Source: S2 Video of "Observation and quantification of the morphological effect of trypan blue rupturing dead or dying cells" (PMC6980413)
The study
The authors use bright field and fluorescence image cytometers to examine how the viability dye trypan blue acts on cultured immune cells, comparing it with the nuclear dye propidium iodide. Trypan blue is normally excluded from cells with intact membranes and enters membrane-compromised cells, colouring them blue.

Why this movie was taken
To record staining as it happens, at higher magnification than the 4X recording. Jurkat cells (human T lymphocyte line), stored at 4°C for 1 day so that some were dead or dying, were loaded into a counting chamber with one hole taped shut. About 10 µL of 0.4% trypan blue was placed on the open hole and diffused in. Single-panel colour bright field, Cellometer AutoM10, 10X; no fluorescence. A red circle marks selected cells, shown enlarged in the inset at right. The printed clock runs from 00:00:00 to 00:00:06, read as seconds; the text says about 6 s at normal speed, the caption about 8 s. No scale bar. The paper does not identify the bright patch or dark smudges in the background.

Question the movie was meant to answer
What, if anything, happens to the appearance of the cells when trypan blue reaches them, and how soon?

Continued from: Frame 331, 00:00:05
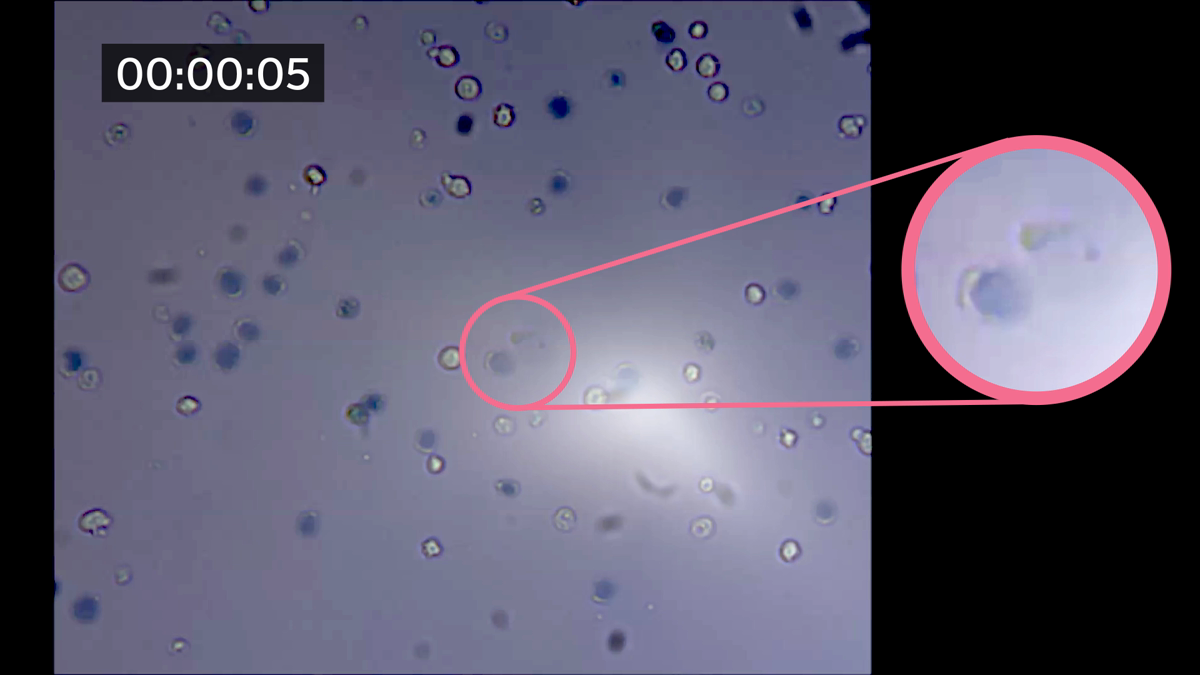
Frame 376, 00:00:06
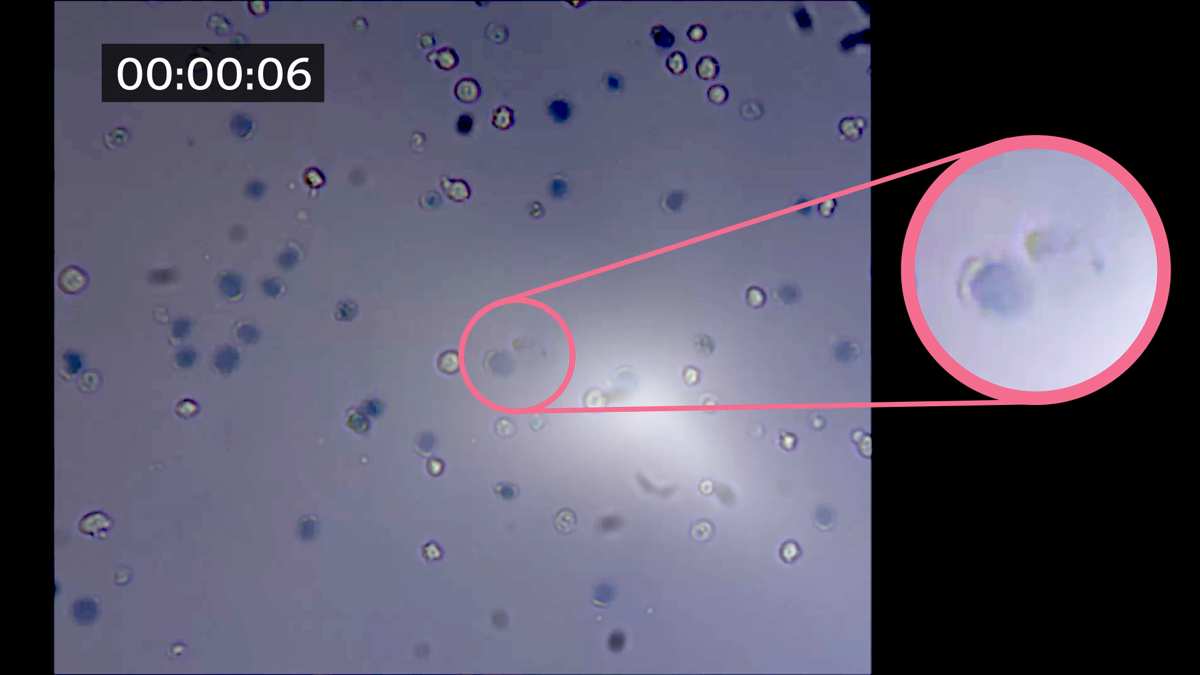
The recording ends with some leaky cells still changing. Over about 0.75 s, the small late-staining body near the upper edge gains roughly 40% more dye, so uptake has not finished at six seconds. In the doublet to the left, the darkened member carries a more definite dye tint inside, which supports slow uptake; a small round body also comes back into view on its far side, so the group has rolled and part of the earlier darkening was probably geometry.

The lower selected cell keeps its dyed body and pale crescent, so its trypan blue is probably still bound to a retained protein scaffold. The irregular cell keeps its refractile remnant, its speck and at most a trace of haze, which fits an insoluble residue left after most contents escaped.

Most large refractile cells still exclude dye. Leaky cells stained at times spread from the first moments to several seconds, and many then broadened and paled, until one was almost invisible. Such a cell could escape a dead-cell count; dying Jurkat cells that disintegrate are known to be missed by trypan blue counting (PMC8769294). This movie alone cannot show whether the dye caused the breakdown.

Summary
Stored Jurkat cells are sorted here by their plasma membranes: intact bilayers exclude trypan blue, while breached ones let it in to bind, probably to protein. At clock 0 many weakly contrasted cells are nearly colourless. Staining is then staggered. Of about twenty leaky cells that could be followed, roughly half reached half of their strongest staining within 1 s, another third by 2 s, and four only at about 3 to 4.5 s. Neighbours in one cluster differ by more than 2 s, so leak size or timing probably matters as well as dye supply. Most large refractile cells stay unstained through 6 s, but two small bodies that were crisp at first later stain strongly.

Filling is often followed by expansion. Dark, compact bodies become broad, pale and even; clear examples reach two to three times their stained area within about 1 to 4 s while keeping most of their dye. The irregular selected cell goes further: it concentrates dye at one edge, disperses into a cloud before clock 1, and its haze then thins gradually through about 5 s, leaving a speck and a refractile remnant. The lower selected cell fills and broadens over about 1.5 s, then keeps its dyed body and pale crescent. Sudden paling of many cells at once, about once per second, is a refresh of the recording rather than a cell event.

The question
Yes: leaky cells take up trypan blue, the quickest within a fraction of a second and others over several seconds, and many then swell or spread and lose contrast over roughly another second or more. Near-disappearance is not universal, and large refractile cells mostly exclude dye. Delay from contact is only approximate, because dye was probably already arriving at the start and no front is visible. Cause is not settled by this movie. In the paper's companion recordings, stored Jurkat cells again broaden after trypan blue staining, heat-killed cells stain over minutes without becoming diffuse, and no cell was seen to turn diffuse during 10 min with propidium iodide. Together these favour an effect of trypan blue on fragile dead cells, but bright field does not show which propidium iodide-treated cells were leaky, and flow and timing were not matched.

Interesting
1. Several dye-excluding cells change from round to angular or knobbly outlines between 0 and 3 s. This could be osmotic shrinkage, cortical contraction or blebbing. Similar outlines are present in the propidium iodide recording, including at its start, so they are not specific to trypan blue. I am moderately sure of the change, though focus may contribute, and unsure of its cause. Test with dye-free carrier of matched osmolarity and with volume imaging.

2. Many stained bodies carry a pale crescent, and these point in different directions in neighbouring cells, so uneven illumination or a common tilt is unlikely to explain them. In some cells a dyed core first fills inside a paler ring and then expands, leaving the crescent. The core may be a nucleus inside residual cytoplasm or membrane. I am fairly confident of the sequence, less so of the identity. Test with DNA and membrane labels and confocal imaging.

3. The dye content of most expanding cells is nearly conserved, whereas the irregular cell loses most of its dye over several seconds but keeps a speck and remnant to 6 s. Swollen chromatin or protein mesh, held in most cells and released in one, would fit. I am confident of the contrast, but not of the material or of any link between speck and remnant. Test by imaging labelled DNA, actin and membrane, with nuclease treatment and a dye-free control.

